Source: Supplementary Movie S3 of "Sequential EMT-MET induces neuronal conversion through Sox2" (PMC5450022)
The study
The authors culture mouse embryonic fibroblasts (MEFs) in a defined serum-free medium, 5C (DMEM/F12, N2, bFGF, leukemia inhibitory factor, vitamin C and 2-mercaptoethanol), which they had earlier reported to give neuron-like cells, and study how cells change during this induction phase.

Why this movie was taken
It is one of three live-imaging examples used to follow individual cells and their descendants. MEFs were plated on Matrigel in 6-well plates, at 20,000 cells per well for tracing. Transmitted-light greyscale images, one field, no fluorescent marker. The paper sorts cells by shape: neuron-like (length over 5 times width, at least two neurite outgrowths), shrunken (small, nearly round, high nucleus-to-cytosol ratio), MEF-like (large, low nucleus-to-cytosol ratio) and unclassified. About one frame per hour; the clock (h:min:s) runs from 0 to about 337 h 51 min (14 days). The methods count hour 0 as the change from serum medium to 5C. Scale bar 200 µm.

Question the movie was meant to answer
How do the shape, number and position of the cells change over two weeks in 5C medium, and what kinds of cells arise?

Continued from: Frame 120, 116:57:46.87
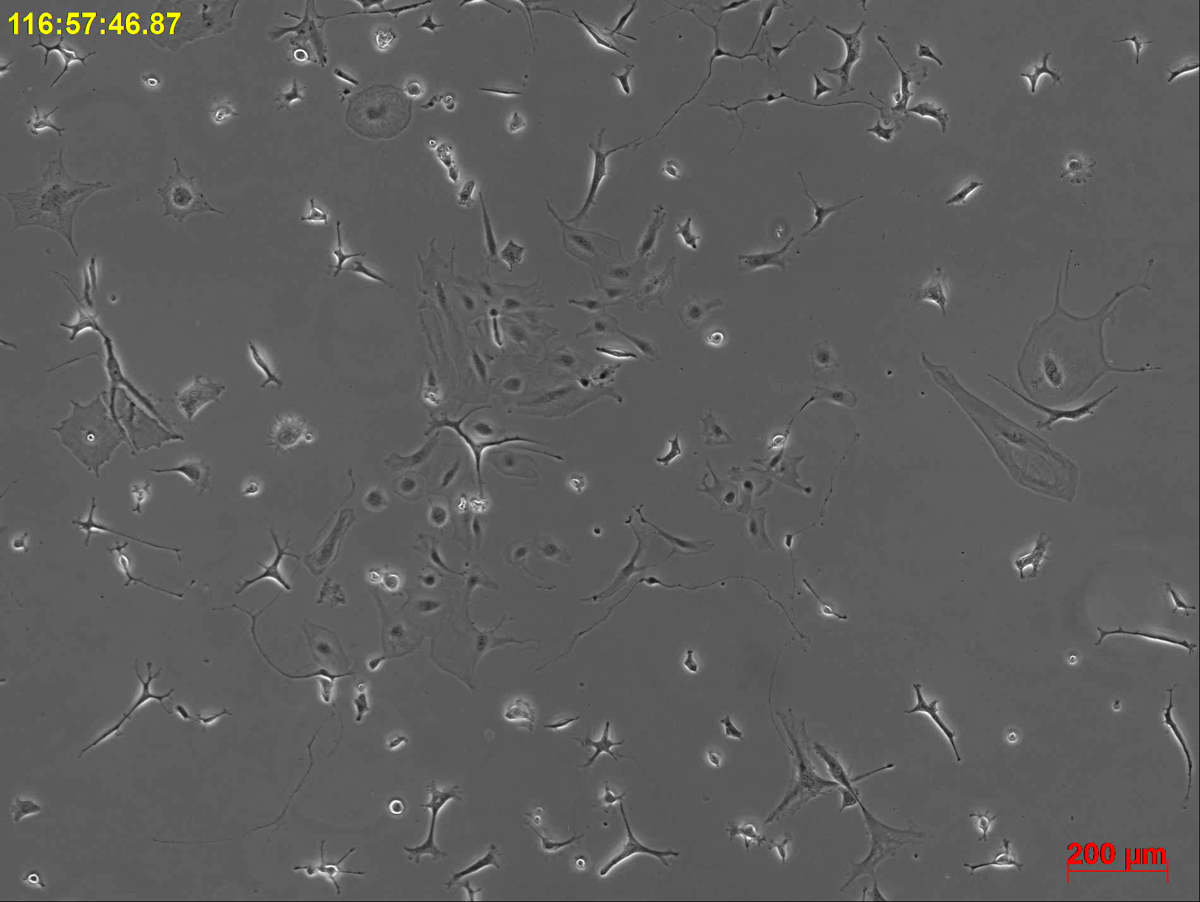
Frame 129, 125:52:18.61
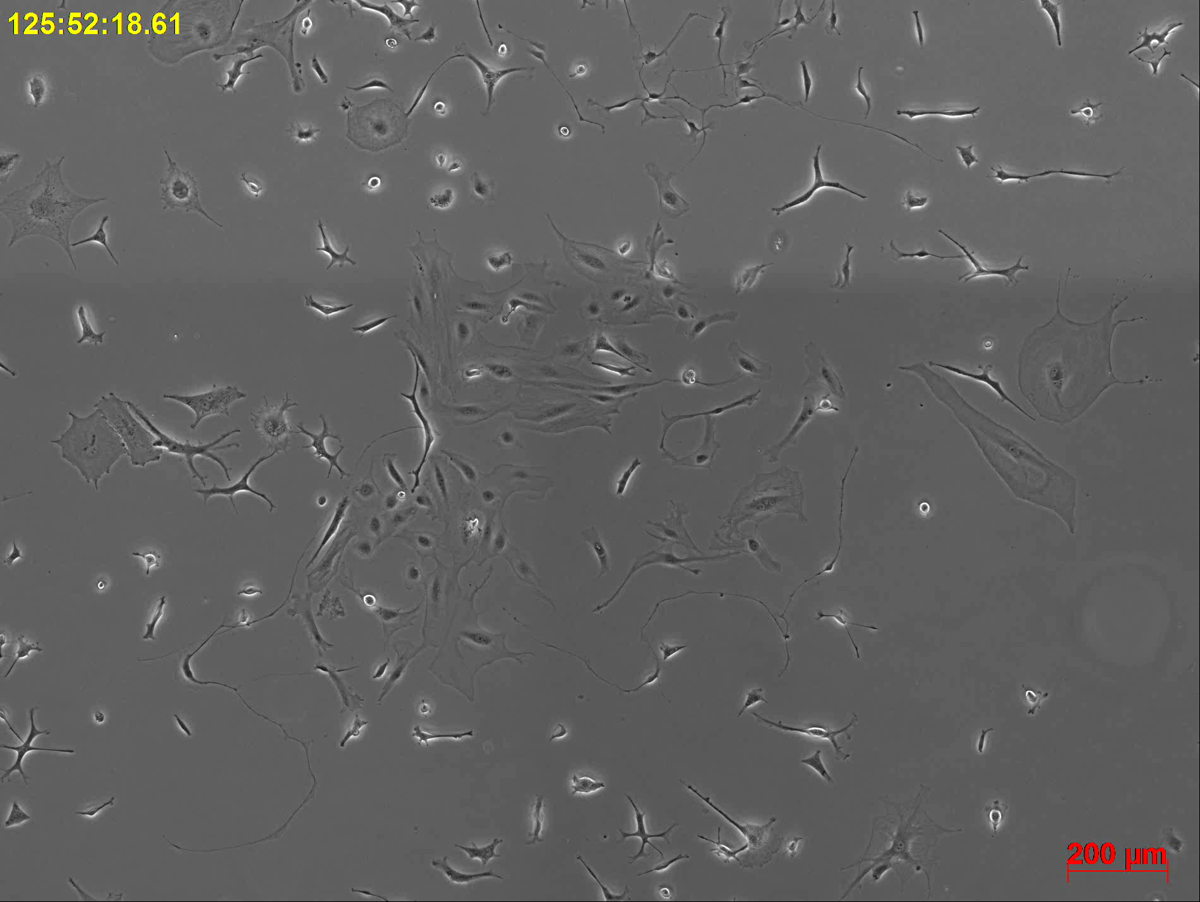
One of the two small-bodied cells right of the cluster shows that it can migrate while keeping its long process. Its soma slides roughly 200 µm between about 118 and 123 h, then slows, leaving the fine, beaded process curving behind it. This resembles nucleokinesis in migrating neurons, where dynein and myosin pull the nucleus along microtubules, but it is not proof of neuronal fate. Its partner's soma stays nearly in place. Their processes meet or cross, and a branch beyond that point lengthens until about 124 h, then shortens by 125:52. Contact is possible; a synapse cannot be inferred. A cell at lower left also carries a winding process of several hundred micrometres.

Nearby, a small flat cell spreads a broad lamella and becomes MEF-like. The three-armed cell narrows into a spindle along the cluster's left edge, while the cluster's lower part looks denser, through division or arrival.

The background brightness shifts here without mass rounding, so brightness alone was weaker evidence for a handling trigger than I implied.

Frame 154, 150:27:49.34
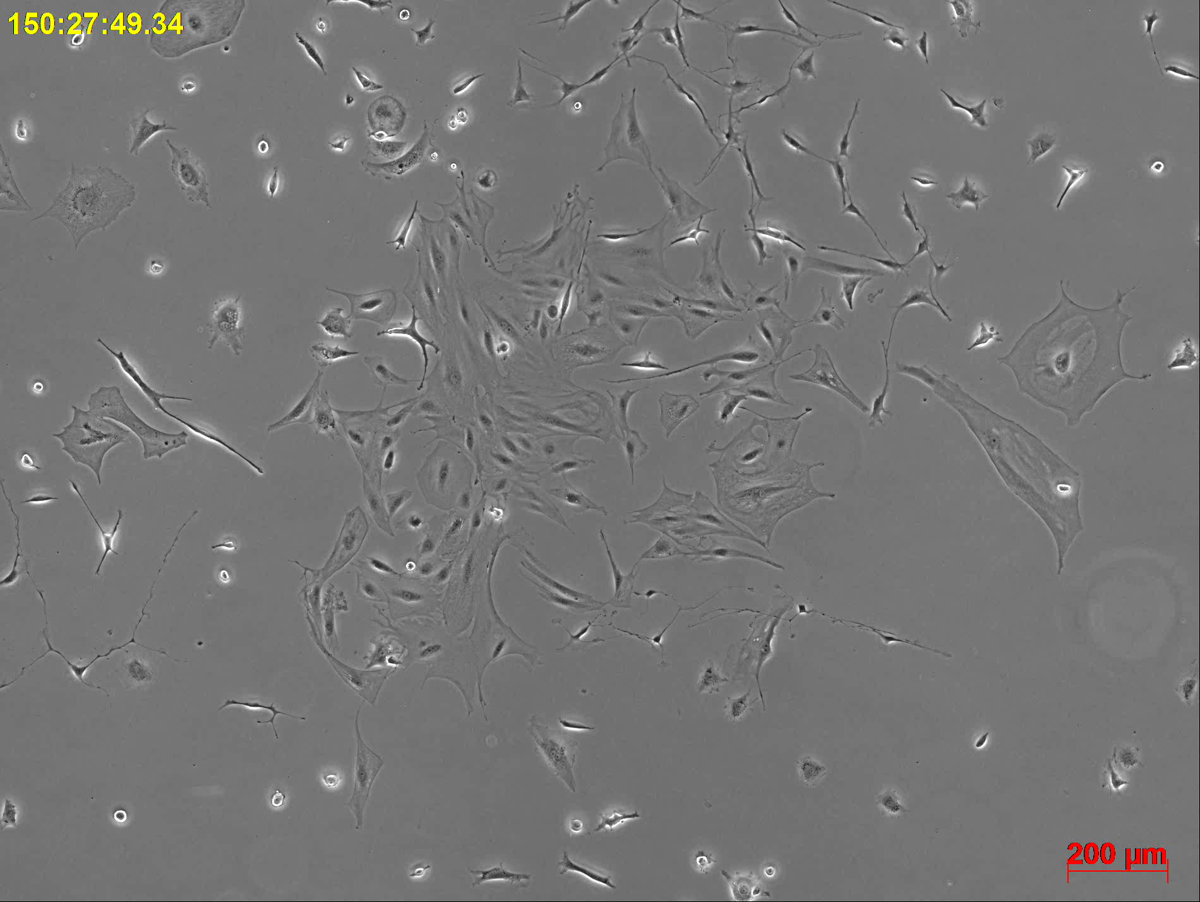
The central patch is the growing part of this culture. It fills in and extends toward the right and bottom until its two lobes merge into a nearly continuous sheet of thin, low cells, and the nuclei in its territory rise by about half within a day. Gradual expansion fits local proliferation, probably supported by bFGF and insulin, plus some arrival of neighbours. The patch has grown in place since the first day from a few attached cells that visibly divided there, which makes division the more likely main source, although individual divisions are hard to follow in this crowd. Below the patch, stellate cells become sparser, through migration, detachment or death.

Outside it, shape remains fluid. The many-armed column beside the left flat pair stretches by about 142 h into a curved strand of 450 µm or more, possibly several cells, then straightens and separates. The disc-shaped flat cell contracts, while the right-hand flat pair stays anchored.

Small-bodied cells with beaded processes persist, including one at lower left with two long arms. Right of the patch the long arbors have been rearranged, so individual identity is uncertain.

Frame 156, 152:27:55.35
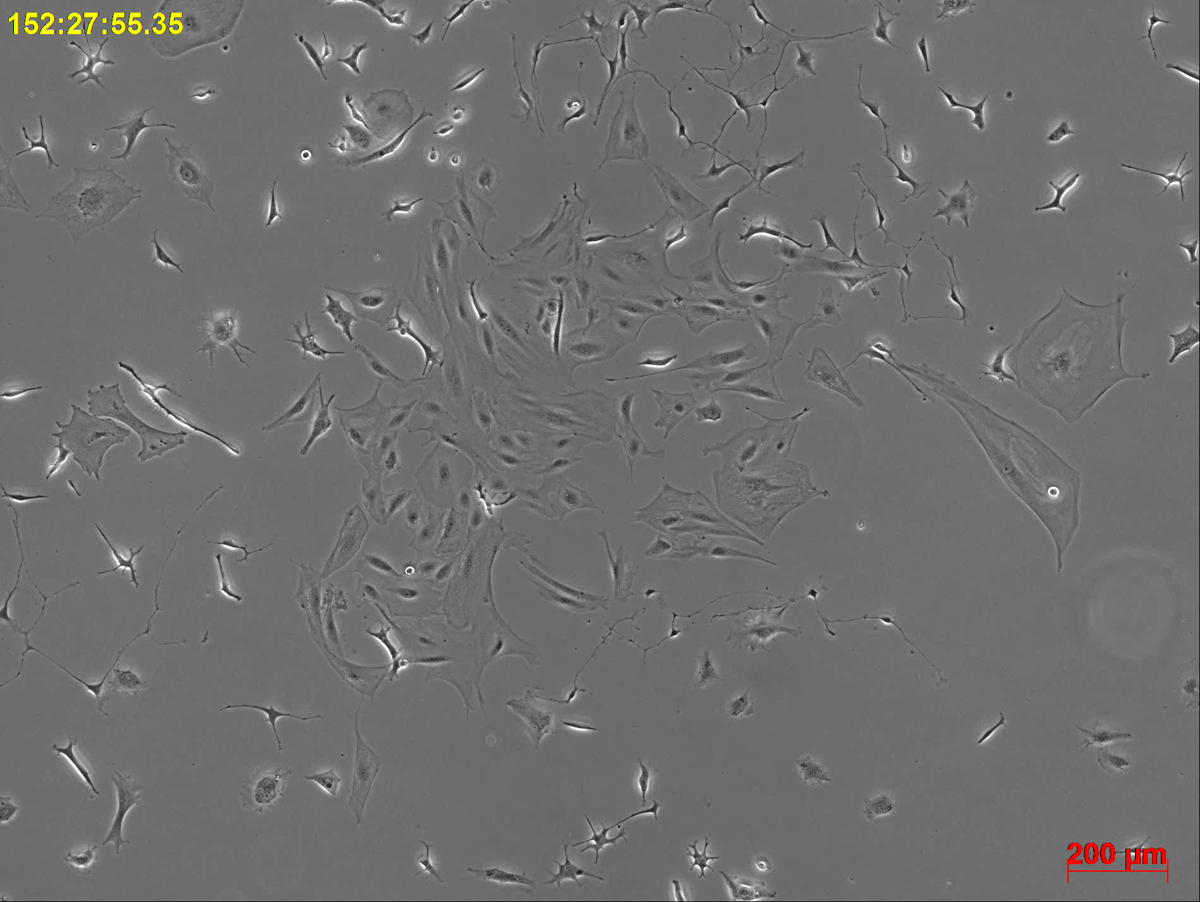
Many weakly spread cells are rebuilding their adhesions and protrusions. Within an hour, numerous round, bright cells outside the central patch become pointed or stellate, and by 152:27 many have several arms. At the patch's left edge, two compact, granular cells turn spiky. Such quick recovery again fits reversible contraction, probably after a disturbance just before this interval, with actin-driven protrusion and integrin attachment then restored. So I leaned too far toward loss in explaining the sparse cells below the patch: some had probably only rounded up.

The response is uneven. The patch and large flat cells barely change, while the column beside the left flat pair shortens from about 420 to 300 µm. A spread cell right of the patch withdraws its lamella into a granular, spiky body.

Neuron-like shapes persist through this. The lower-left cell keeps its two long arms, and below the patch a small soma apparently moves about 120 µm downward, trailing a beaded process, as in the earlier migrating cell.

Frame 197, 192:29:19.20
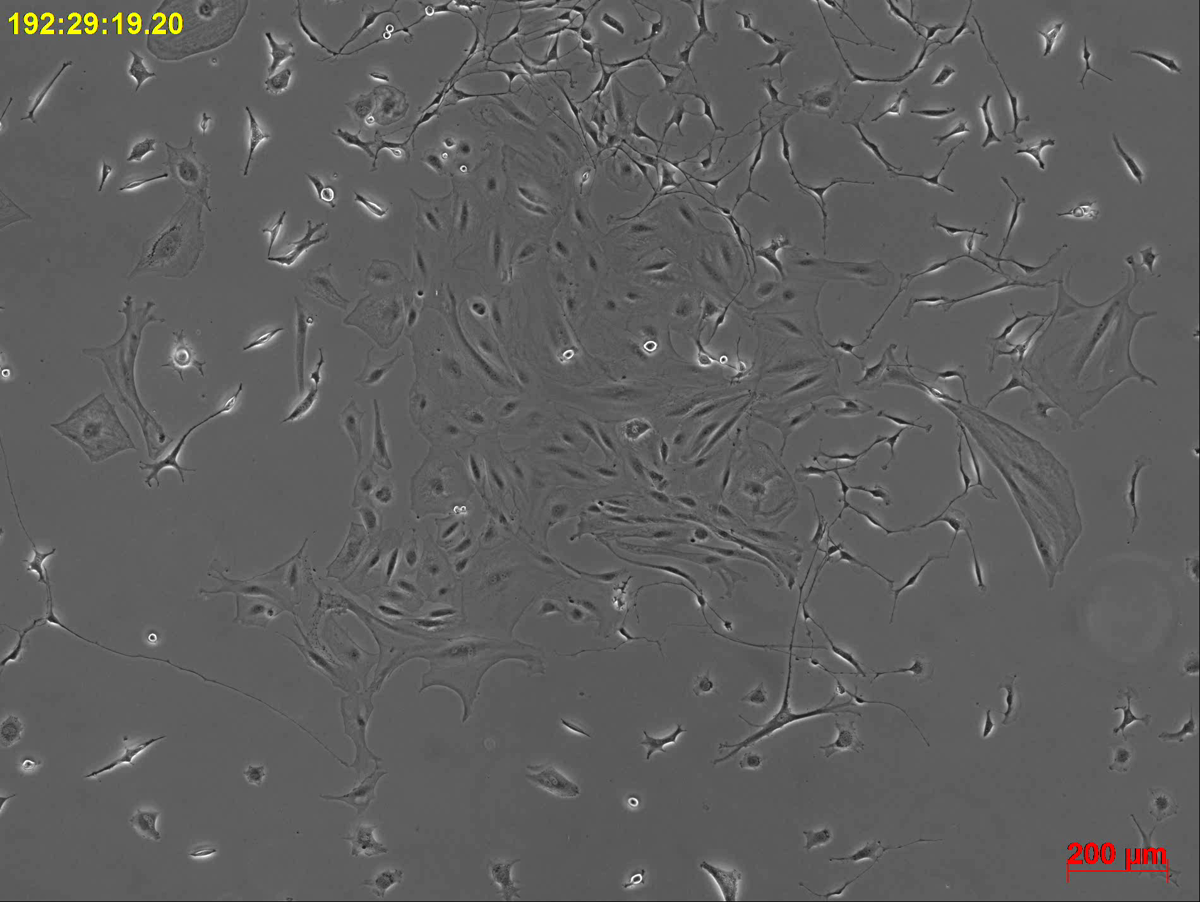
The central patch keeps growing into a continuous sheet of thin, low cells. Between about 159 and 179 h it fills its gaps and takes in the broad cells at its lower right, then spreads upward, with many more nuclei. Proliferation is still the likeliest source; scattered round, bright cells could be mitoses or dying cells on top. Spindles at its lower-right edge align side by side, as crowded fibroblasts do in other cultures.

Stellate cells increasingly crowd the sheet's upper and right margins. The companion movie of the adjoining field, which overlaps the top of this one, shows a dense thin-armed population building up just above over the same days, so spread from there probably adds to any local division. A thick, multi-armed cell or small bundle emerges from the lower edge by about 173 h and moves clear of it.

The flat cells are less anchored than I implied: one at upper left crawls toward its neighbour, and one of the left pair elongates. The lower right-hand cell stays put but shows long striations, probably stress fibres.

At lower left, a small-bodied cell now carries a process of about 650 µm, although its continuity with the earlier two-armed cell is uncertain.

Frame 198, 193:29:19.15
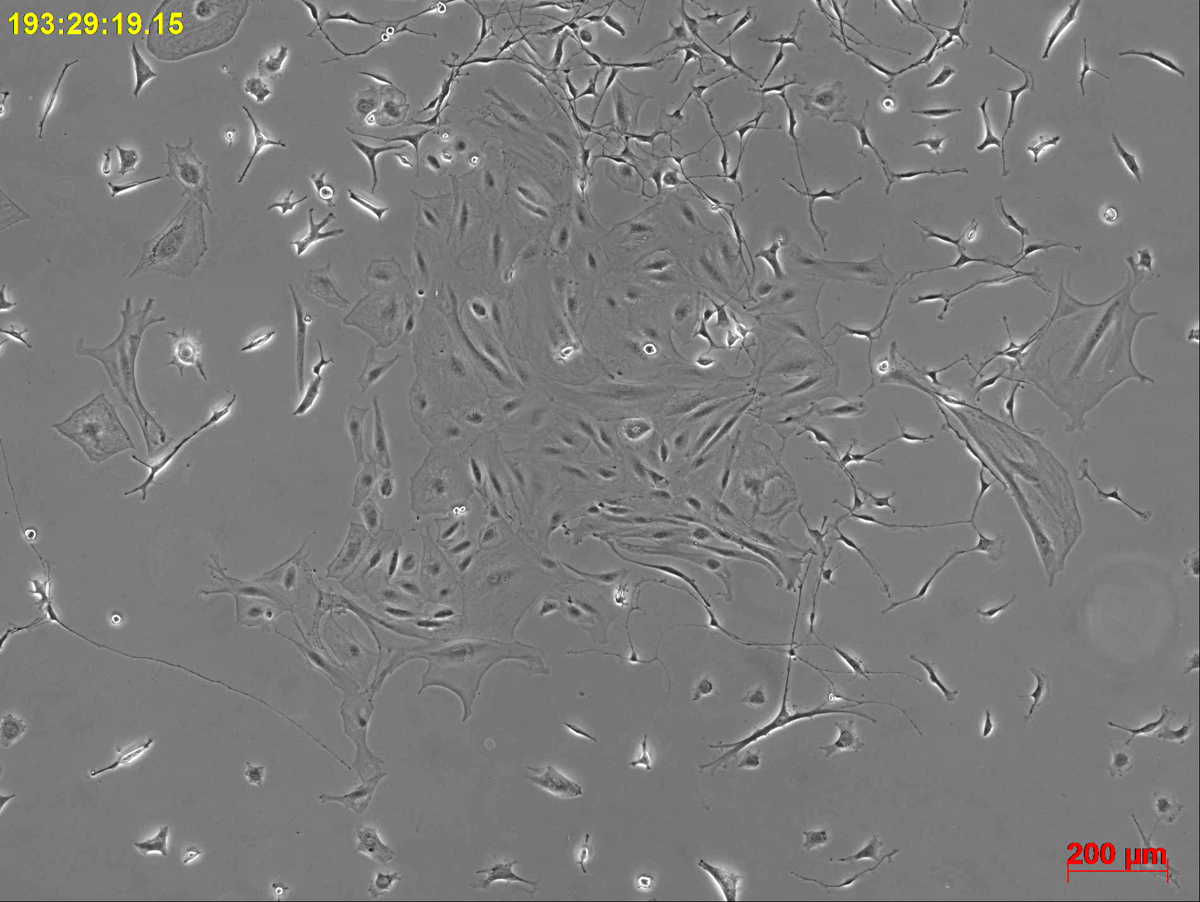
The loosely attached stellate cells are the ones moving in this hour, while the sheet and large flat cells hold nearly still. Around the sheet's right margin, thin-armed cells extend and withdraw branches and change partners within the hour. Near the striated flat cell, one lies stretched along its edge, probably using it as a guide. This speed fits actin-driven protrusion and adhesion turnover, not a change of identity.

Some cells lose their grip: a granular, spiky cell near the right-hand flat cell is probably now the bright round body nearby, and a few others appear, either mitotic or dying. Several compact cells stand out more sharply on the sheet's right side, apparently lying on top of it. No mass rounding accompanies the brighter background.

At lower left, the roughly 650 µm process keeps its course while a cell near its base contracts into a bright body. More than one cell meets there, so this hour alone cannot show which soma owns the process, but its unchanged course fits the small-bodied cell better than the contracting one.

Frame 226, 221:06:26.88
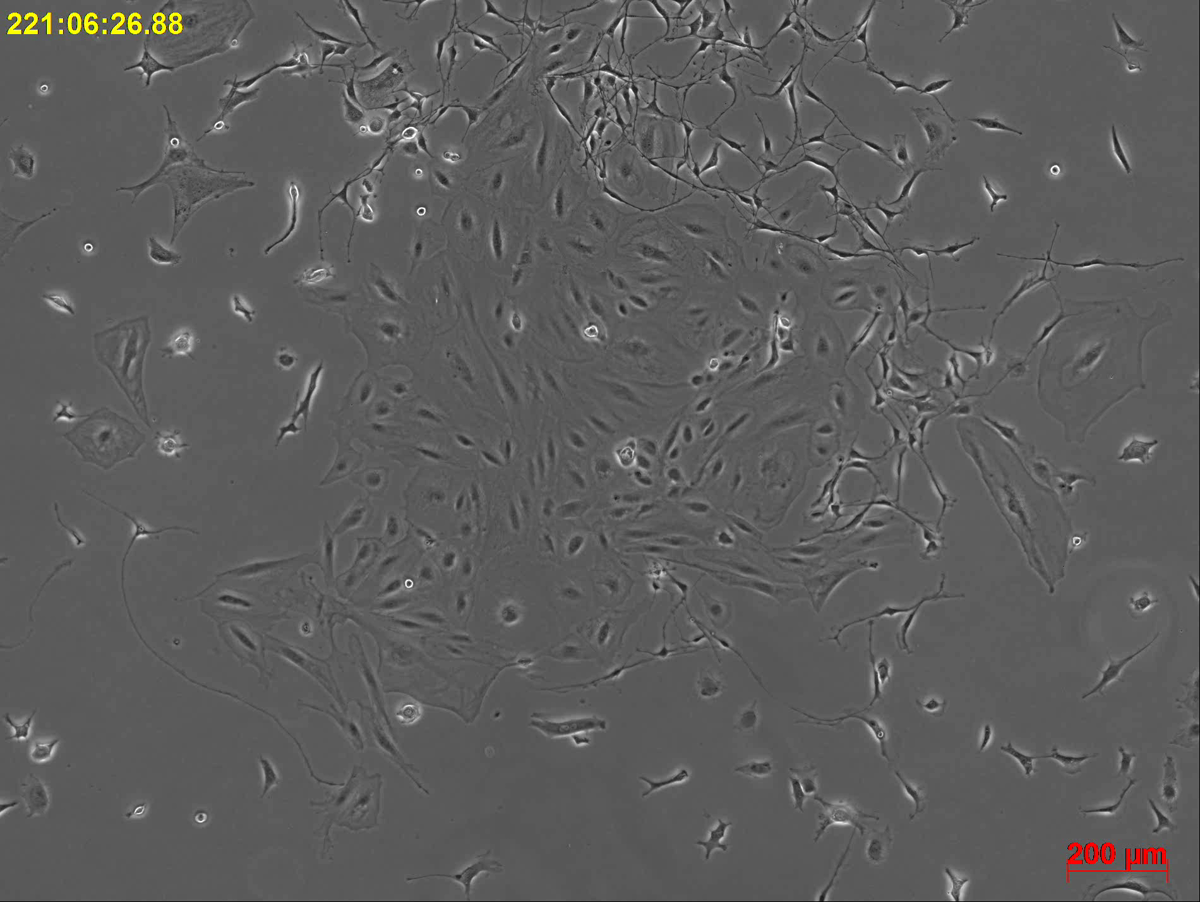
The sheet keeps growing while the thin-armed stellate cells gather around it without visibly joining it. The sheet absorbs flat cells along its left margin and fills its lower-left lobe with many more nuclei, probably through continued division plus arrivals. Beyond its upper and right edges, stellate cells condense into a branched network reaching toward the large flat cells, through migration, division or both. The contrast suggests different adhesion, but not necessarily different lineages.

At lower left, a small three-armed soma now sits at the start of a winding process of roughly 700 µm and holds that place from about 200 h. One arm reaches the bright cell beside the left flat pair by about 210 h, then withdraws. A single neuron-like cell therefore owns this process, although its lineage remains unproven.

Other shapes stay plastic. The multi-armed body below the sheet stretches by 207–212 h, then breaks up, fitting a bundle of cells. The strand by the left pair contracts by 202 h and stays compact, favouring stress or weak adhesion over mitosis.

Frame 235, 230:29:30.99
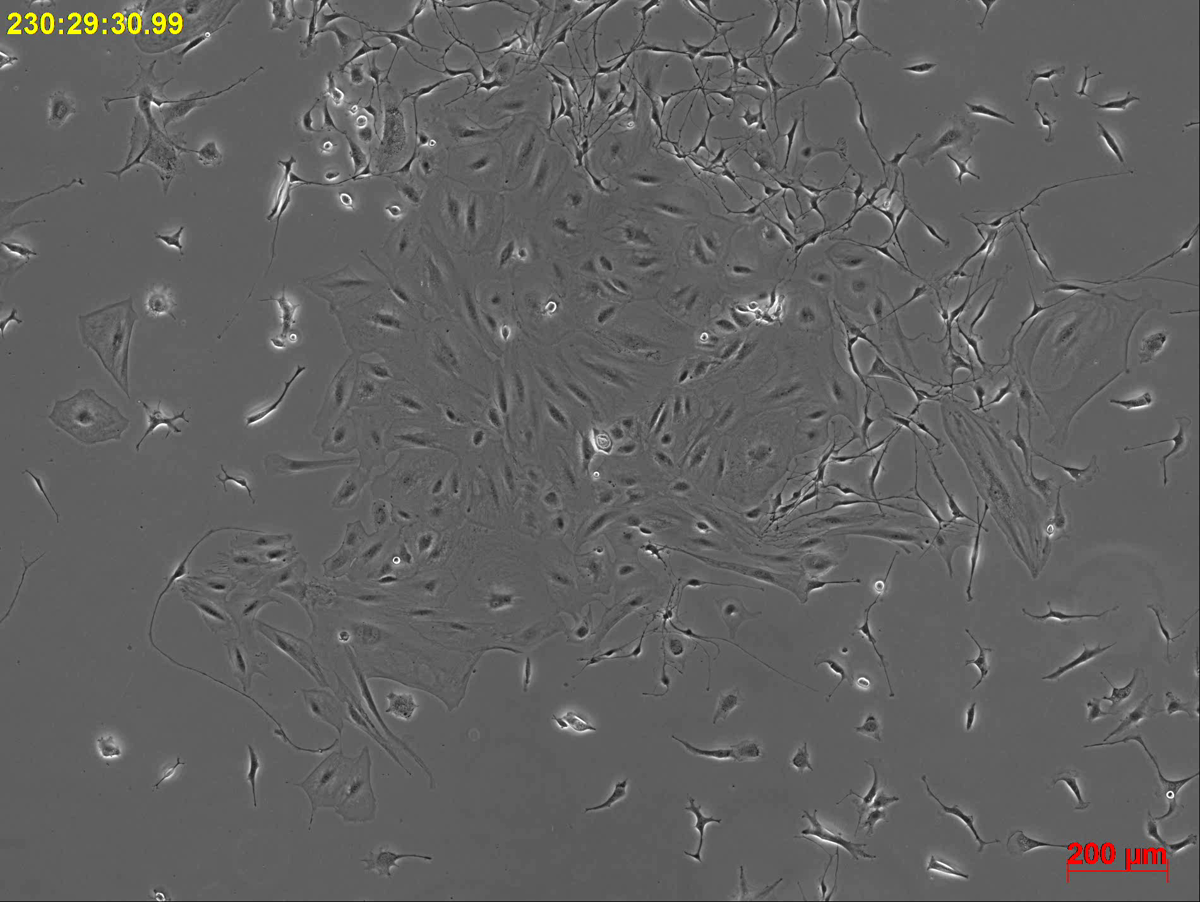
The small-bodied cell at lower left is now migrating while keeping its very long process, which strengthens the idea that the process belongs to it. The soma holds its three-armed form until about 224 h, then sends one arm toward the sheet, and between about 226 and 230 h it moves roughly 150 µm in that direction. Its long process still curves behind it toward the flat cells below. This resembles nucleokinesis behind a leading process, as in migrating neurons, but is not proof of neuronal fate.

One of the two bright cells beside the left flat pair re-attaches within hours, extends arms and changes shape repeatedly, while the other stays compact. So the compact state I read as stress or weak adhesion can be reversible. The upper-left flat cell draws in its lamella late, by 230 h.

Spindles at the sheet's lower-right edge now reach the striated flat cell, through spreading or migration. Stellate cells around it loosen from compact knots into longer chains, still without joining the sheet.

